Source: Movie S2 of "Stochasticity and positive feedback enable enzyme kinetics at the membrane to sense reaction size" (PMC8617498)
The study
The authors rebuild membrane signalling reactions without cells, using purified soluble enzymes (lipid kinases, phosphatases and Ras activators) acting on artificial lipid membranes, and measure reaction kinetics on membranes of different sizes and formats.

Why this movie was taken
It films 100 nM PTEN, a phosphatase that converts the lipid PI(3,4,5)P3 to PI(4,5)P2, on a flat supported lipid bilayer containing 2% PI(3,4,5)P3. The grey signal is 20 nM Alexa488-PLCδ PH, a fluorescent probe that binds the product PI(4,5)P2, imaged by TIRF; brighter means more PI(4,5)P2. On the left, chromium lines on the glass divide the membrane into 5 × 5 µm corrals, which lipids cannot leave; on the right is unrestricted free bilayer. Both share the same solution above. PTEN and probe are flowed in from solution. The printed clock runs from 00:00 to 09:50 (min:s), about 10 s per frame. Scale bar 10 µm.

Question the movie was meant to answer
How does the PI(4,5)P2 signal change over time in the corrals and in the free bilayer, and do the two regions, or individual corrals, differ?

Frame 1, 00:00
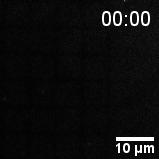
The system is a two-dimensional phosphatase reaction: PTEN binds from solution to a supported bilayer and removes the 3-phosphate from PI(3,4,5)P3, leaving PI(4,5)P2 in the membrane. The PLCδ PH domain reports that product by binding its headgroup reversibly, and TIRF picks out the probe held at the membrane. PTEN itself is unlabelled, so its recruitment can only be inferred. In other work, basic residues in PTEN's N-terminal region bind PI(4,5)P2 and lengthen its stay on the membrane [PMC7048775], so product could recruit more enzyme, a possible positive feedback.

The chromium barriers test whether membrane size matters. Lipids and bound PTEN cannot cross between corrals, but enzyme can still exchange through the shared solution. By my estimate a 25 µm² corral holds several hundred thousand PI(3,4,5)P3 molecules, so chance differences in substrate should be tiny; differences between corrals would more likely come from the few PTEN molecules that land early. In free bilayer, diffusion should average such differences out.

At present almost no PI(4,5)P2 is reported: both regions are very dark, the free bilayer slightly less so, and the corral grid is barely distinguishable. This fits a membrane still holding its unconverted substrate, which this probe hardly recognises, although probe that has not yet arrived would look the same.

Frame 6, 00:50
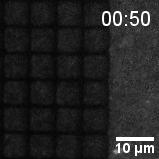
PTEN has begun converting PI(3,4,5)P3, and product builds up faster in the free bilayer than in the corrals. After about 10–20 s with almost no signal, probably flow-in and PTEN landing, bound PH domain rises in both regions. By 00:50 the free bilayer is roughly twice as bright as the corrals. Both share one solution, so probe arrival may shape the lag but hardly explains the gap.

If product recruits PTEN, the free bilayer can pool it: each bound enzyme's PI(4,5)P2 spreads and helps capture more, and that enzyme can wander to fresh substrate. A corral must start its own feedback from its own landings. This is still a guess, because chromium could also dim the corrals optically; a shared final plateau would argue against that.

The corrals remain closely matched, with none clearly ahead, so the chance differences I anticipated are not yet visible. The free bilayer also brightens almost evenly, without a spreading front.

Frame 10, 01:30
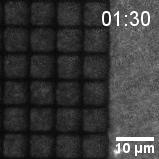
PTEN keeps converting PI(3,4,5)P3 in both regions, and bound PH domain rises steadily, by about 1.8-fold in 40 s, with no clear surge or slowing. The absolute gap has widened, while the free bilayer stays about twice as bright as the corrals. If feedback were running further ahead in the free bilayer, I would expect that ratio to grow. A steady ratio fits similar kinetics with less light collected from the corrals as well as it fits a corral reaction running at a proportionally lower rate; how each region approaches its own plateau should decide.

The corrals still rise together, with only small differences between them, so many PTEN visits probably contribute to each one. The free bilayer stays nearly even right up to the barrier, only about a tenth dimmer in the last couple of micrometres, and that fraction is not changing, so it is probably optical. Lipids diffusing at a typical 1–3 µm²/s would spread 10–20 µm in these 40 s, enough to smooth local product.

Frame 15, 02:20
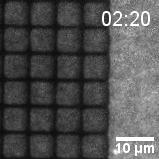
PTEN is still turning over PI(3,4,5)P3 briskly in both regions, with bound PH domain up about 1.45-fold in 50 s. Its pace has just begun to ease: the gain per second is roughly a fifth lower than over the previous 40 s, by the same proportion in the free bilayer and in the corrals. Strong product feedback should bend the curve upward and substrate exhaustion should flatten it. The rise is close to linear up to about 02:10, which suggests either that feedback is weak here or that extra PTEN recruitment is offsetting falling substrate; unlabelled PTEN cannot separate these.

The free bilayer remains about twice as bright as the corrals, so the two gain in proportion. Matched kinetics with dimmer corral optics would give this, and so would a proportionally lower reaction rate in the corrals. Individual corrals stay nearly in step, with passing bright specks no larger than noise. With 100 nM PTEN overhead, each corral probably receives enough enzyme visits to average out most chance differences.

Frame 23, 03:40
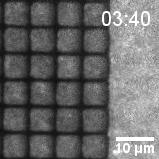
PTEN is still making PI(4,5)P2 everywhere, but the free bilayer is now clearly slowing. Its bound PH domain rises only about 1.2-fold in 80 s, at roughly half the earlier gain per second, while the corrals rise nearly 1.5-fold with little slowing. Falling PI(3,4,5)P3 is the likeliest brake, because fewer substrate molecules are available to each bound PTEN. A ceiling on probe binding could also bend the curve, but membranes carrying equal product would then bend together.

The free-to-corral ratio has therefore slipped from about twofold to about 1.7. A fixed optical loss over chromium would leave the ratio unchanged, so matched kinetics with merely dimmer corrals no longer fits: the free bilayer is further along, with the corrals lagging. A display that compresses bright values could mimic this, but the fixed light and dark areas within the free bilayer keep the same relative contrast as it brightens, which argues against it.

The corrals still advance nearly together, with passing patches no larger than noise, and no reaction front crosses the free bilayer.

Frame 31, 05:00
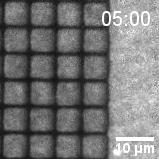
PTEN has nearly run out of productive work in the free bilayer while it is still converting PI(3,4,5)P3 in the corrals. Bound PH domain gains only about 6% in the free bilayer over these 80 s, not far above the frame-to-frame flicker, but nearly 20% in the corrals. The free-to-corral ratio drops again, to just under 1.5.

This continues the earlier slip and strengthens the reading that corrals lag: with substrate nearly spent, the free membrane levels off while the corrals still have PI(3,4,5)P3 left. Probably fewer PTEN molecules are held per area in a corral, as product-assisted recruitment would predict, but unlabelled enzyme leaves this a guess. A ceiling on probe binding remains possible, but it should act at the same product density in both regions, so it would not by itself flatten the free bilayer first. How far the corrals close the gap is the next test.

Corrals remain nearly in step, with none finishing conspicuously early. A fixed bright spot beside the barrier has intensified, probably an adhering vesicle or probe aggregate rather than a reaction focus, since nothing spreads from it.

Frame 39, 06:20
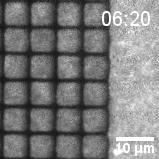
PTEN's net conversion is now slowing in the corrals as well, but it has not stopped there. Bound PH domain rises about 9% in the corrals over these 80 s, roughly half its previous gain, and about 3% in the free bilayer. The free bilayer has probably used up nearly all of its accessible PI(3,4,5)P3, while the corrals still have some left to convert.

The free-to-corral ratio falls again, from just under 1.5 to about 1.4, so the corrals are still closing the gap. A signal that only scaled with dimmer corral optics would not keep catching up, so the delay in the corrals is kinetic, whatever constant optical difference may lie beneath it. If the corrals level off before they match the free bilayer, the remaining gap would suggest less collected light or less accessible lipid there.

The corrals continue nearly together, and bright patches that come and go in the free bilayer do not spread.

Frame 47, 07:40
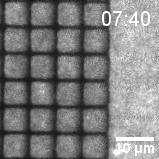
PTEN's net reaction has stopped in the free bilayer and is finishing in the corrals. Bound PH domain changes by about 1% in the free bilayer over these 80 s, within flicker, while the corrals still gain about 4%, most of it early in the interval. Most accessible PI(3,4,5)P3 has probably been converted, and with no kinase present to remake it, PI(4,5)P2 simply persists while probe keeps binding and leaving. The absence of a decline argues against strong bleaching or probe loss, unless slow residual production is balancing it.

The free-to-corral ratio eases further, to about 1.35, so the corrals have been catching up ever since about 02:20, when the free bilayer began to slow. What gap remains, with corral centres at nearly three-quarters of the free bilayer's signal, probably reflects less collected light or less accessible lipid in the patterned area, and the lag sits on top of it.

All corrals reach similar levels, with no unconverted outliers, as expected if they began with nearly equal substrate.

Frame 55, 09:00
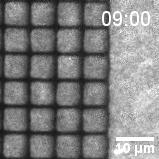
The PTEN reaction has reached its end point in both membranes: each gains no more than about 2% in bound PH domain over these 80 s, close to flicker. Most accessible PI(3,4,5)P3 is probably spent, so PTEN and probe can keep binding and leaving without any net change in lipid.

The corrals hold at about three-quarters of the free bilayer's signal, and the two no longer converge, so unfinished conversion is an unlikely cause of what gap is left; a lasting difference in light collection or accessible lipid fits better. With both regions now level, each can be scaled to its own end point. On that scale the free bilayer was half converted at about 01:35 and the corrals at about 02:30, roughly 1.6 times later. That is a clear lag, and slower feedback in small membranes would predict it, although unlabelled PTEN does not show the cause.

Individual corrals stay within a few percent of one another, and these small differences persist, so they are probably fixed by illumination or local lipid. Chance in enzyme arrival has left no visible difference in final product, as expected once substrate is exhausted everywhere.

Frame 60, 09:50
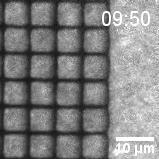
The reaction stays at its end point: neither membrane gains or loses bound PH domain beyond flicker over these 50 s, so PI(4,5)P2 persists with no detectable net turnover. The corrals carry about three-quarters of the free bilayer's signal.

Over the whole movie, both regions rose smoothly and then levelled off, without an accelerating phase I could resolve. Scaled to its own end point, the free bilayer reached half conversion at about 95 s and the corrals at about 150 s, so confinement to a small membrane delayed the reaction about 1.6-fold. The free bilayer also rose almost linearly to roughly two-thirds of its plateau, so each remaining substrate was being converted faster as substrate fell. Product-assisted recruitment of PTEN would do this, and so would a limited amount of bound enzyme kept busy by plentiful substrate. In companion movies of an OCRL phosphatase domain and of PTENΔPBD, whose name implies loss of the PI(4,5)P2-binding part, corrals do not lag, so the delay is probably tied to that product binding; unlabelled PTEN leaves it an inference here.

The corrals rose nearly together, so conversion probably averaged over many enzyme visits in each. The bright spot beside the barrier remains fixed with no spreading signal around it, which still fits an adhering vesicle or aggregate.

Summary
PTEN binds from solution to the bilayer and converts PI(3,4,5)P3 to PI(4,5)P2, which the PLCδ PH domain reports by reversible binding. At 00:00 almost no product was reported. After a lag of about 10–20 s, probably flow-in and enzyme landing, product rose smoothly in both regions. From 00:50 to 02:20 the free bilayer was about twice as bright as the corrals, and both gained almost linearly, easing only slightly by 02:20. The free bilayer then slowed sharply and was almost level by 05:00. The corrals slowed later, still gaining about 9% from 05:00 to 06:20 and about 4% by 07:40, and both regions stayed level from 07:40 to 09:50, with corral centres at about three-quarters of the free signal.

Substrate exhaustion is the likeliest brake, and without a kinase the product persists. In other work PI(4,5)P2 lengthens PTEN's stay on the membrane [PMC7048775], and both recruitment and activation by product were needed to fit its kinetics [PMC5813967]; unlabelled PTEN leaves the mechanism unseen here.

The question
The movie shows PI(4,5)P2 rising and levelling off in both regions, and it shows that the corrals lag. Scaled to its own plateau, the free bilayer is half converted at about 95 s and the corrals at about 150 s; at 01:30 the corrals have only about two-thirds of the free bilayer's conversion. The free-to-corral ratio falls from 2.0 to about 1.34, which fixed optics cannot produce. Display compression is unlikely, because fixed contrasts within the free bilayer keep their relative size. A probe-binding ceiling would bend equally converted membranes together.

Companion movies point to product binding as the cause: corrals keep pace or run slightly ahead with an OCRL phosphatase domain and with PTENΔPBD (recorded from part-way through its rise), but lag strongly with the kinase PIP5K. The remaining plateau gap probably reflects optics or accessible lipid, and it differs between preparations.

Individual corrals rise almost together. Their half-conversion times run from about 135 to 163 s, a small spread but wider than among equal patches of free bilayer, and all end within a few percent.

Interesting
First, corrals stay nearly in step although they lag as a group. A size effect on the average rate therefore does not need large chance differences between corrals; many short PTEN visits probably average those out. In the companion PIP5K movie the same corrals spread several times more widely. Moderately sure. Lowering PTEN or shrinking the corrals should widen the spread if landings become limiting; single-molecule tracking of labelled PTEN would give visit number and dwell time. Corrals beside the free bilayer are slightly earlier, perhaps through stray light.

Second, the plateau may not be purely substrate exhaustion. With 20 nM probe over a lipid-rich membrane, depletion of probe from the shared solution could also cap the signal, though it would not flatten the free bilayer before the corrals. Low confidence. Adding more probe, or calibrating against bilayers of known PI(4,5)P2 content, would test it; a PI(3,4,5)P3 sensor would show whether substrate is gone.

Third, a fixed bright spot beside the barrier appears by about 00:30, is stronger by 05:00, and persists. It could be an adhering vesicle whose own PI(3,4,5)P3 is converted, or a growing probe aggregate. Low confidence. A lipid dye and photobleaching recovery would separate these.

